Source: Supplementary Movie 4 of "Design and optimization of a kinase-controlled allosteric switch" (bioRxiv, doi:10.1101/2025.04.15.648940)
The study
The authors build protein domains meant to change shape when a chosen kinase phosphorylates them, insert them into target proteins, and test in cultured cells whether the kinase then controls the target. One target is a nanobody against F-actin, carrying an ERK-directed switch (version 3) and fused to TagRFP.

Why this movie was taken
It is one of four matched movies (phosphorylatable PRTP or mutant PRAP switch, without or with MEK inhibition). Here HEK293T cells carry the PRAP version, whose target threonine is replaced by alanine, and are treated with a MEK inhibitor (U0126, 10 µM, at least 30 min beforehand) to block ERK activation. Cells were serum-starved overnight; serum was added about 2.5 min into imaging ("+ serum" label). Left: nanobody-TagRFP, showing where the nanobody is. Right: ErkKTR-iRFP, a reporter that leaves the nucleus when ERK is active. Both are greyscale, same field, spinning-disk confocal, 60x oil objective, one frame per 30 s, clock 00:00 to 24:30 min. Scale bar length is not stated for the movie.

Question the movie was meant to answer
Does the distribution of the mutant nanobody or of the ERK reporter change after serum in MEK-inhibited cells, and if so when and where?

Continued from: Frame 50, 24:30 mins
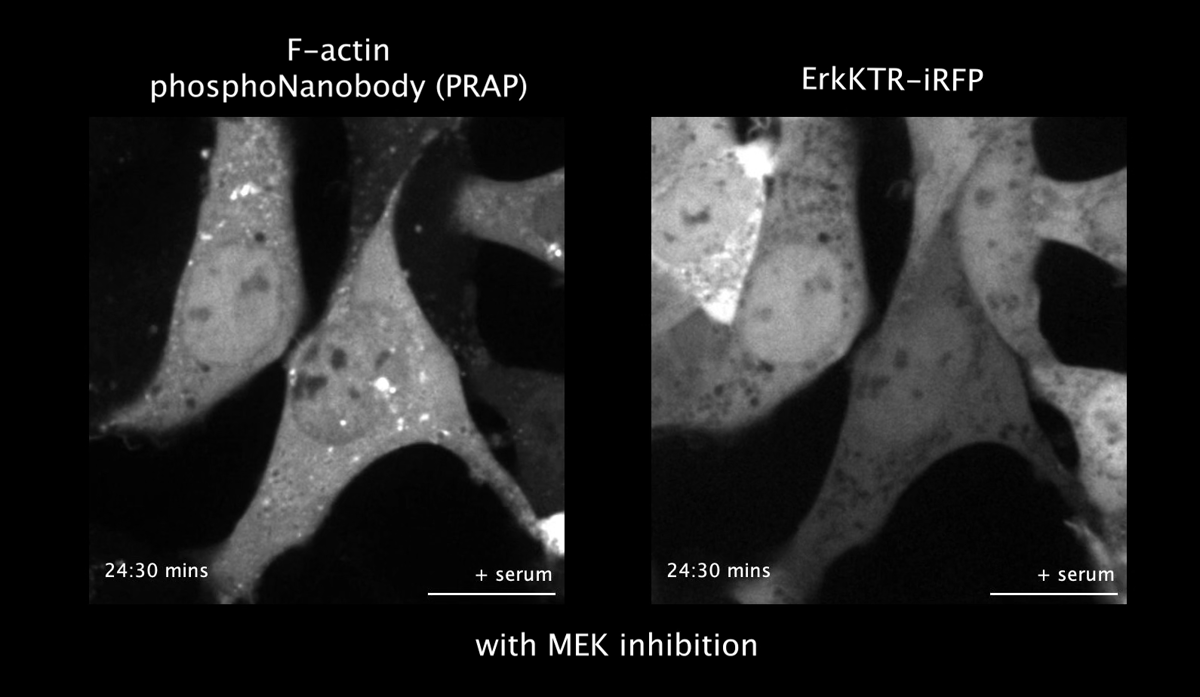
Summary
Serum growth factors normally activate ERK through Ras, Raf and MEK, and active ERK drives the KTR out of nuclei. Here U0126 blocks MEK, and PRAP lacks the switch threonine. The KTR stays concentrated in the round nucleus from 00:00 to 24:30, at about 1.4 to 1.7 times its cytoplasm. In the central cell it is weakly nuclear at first (1.2 times), rises to nearly 1.5 between 05:00 and 09:00, then drifts back to about 1.3. The nanobody stays mostly diffuse with bright puncta, without filaments or a lasting actin rim. In the round-nucleus cell it fades throughout, in nucleus and cytoplasm together and fastest before serum (added at about 02:30). Nuclear enrichment slips only modestly, from about 1.25 to 1.15 by 12:30, then holds.

The cells themselves remain active. Several contract together from 02:30 to 03:00, perhaps with a focal shift. The strongly expressing cell blebs from 03:30 to about 06:00, then rounds and spreads by 12:30, and from 19:30 packs KTR-rich cytoplasm into corners. Neighbours also bleb or crumple. Nanobody puncta cluster and move late in the movie. Actin remodelling and traffic therefore continue without detectable ERK activation.

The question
Neither probe shows a sustained serum-driven redistribution of the kind ERK would cause; compare 00:00, 05:30, 12:30 and 24:30. The nanobody's main change is a whole-cell fade that begins before serum, probably bleaching. The early rise in nuclear KTR contrast is opposite to export.

The matched movies make this a meaningful negative. In the uninhibited PRAP movie, the same serum step turns several nuclei darker than their cytoplasm by 07:30 to 09:00, with partial recovery later, while most of its nanobody stays diffuse. In the uninhibited PRTP movie, KTR export is accompanied by a cortical nanobody rim. So MEK inhibition accounts for the missing KTR response, while the PRAP comparison suggests the nanobody would stay largely diffuse even with ERK active.

The right-hand neighbours are less certain. Nuclear KTR contrast in the lower one falls from about 1.8 to 1.4, with much of the change by 09:00, but its nucleus never becomes darker than its cytoplasm. Shape, overlap or focus could explain that; weak residual ERK activity cannot be excluded.

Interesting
1. The strongly expressing cell blebs about a minute after serum, then spreads, and neighbours bleb or contract too. Similar surface activity follows serum in the matched movies, with or without inhibitor, so it probably does not require ERK. LPA is present in bovine serum [PMC9520027], and receptor-driven blebbing in HEK293 cells is blocked by ROCK inhibition [PMC3443220]. The blebbing is clear; its cause is not, because mechanical disturbance is shared by all four movies. Test medium-only addition, purified LPA, and ROCK inhibition.

2. The nanobody is enriched in the round nucleus but slightly depleted in the central cell's, from start to end. The round-nucleus cell also fades more, by roughly a third against a fifth. Cells may differ in nuclear import or retention, or in nuclear actin binding; bleaching and focus could explain the fading. I am confident of the difference, not its cause. Test with z-stacks, nuclear FRAP, TagRFP alone and a non-binding nanobody.

3. Mobile nanobody puncta lack clear KTR counterparts and cluster reversibly beside the central nucleus. They may be lysosomes retaining acid-tolerant TagRFP, or aggregates; I lean moderately toward lysosomes. Test with LysoTracker, a lysosomal marker, nocodazole and another fluorescent tag.

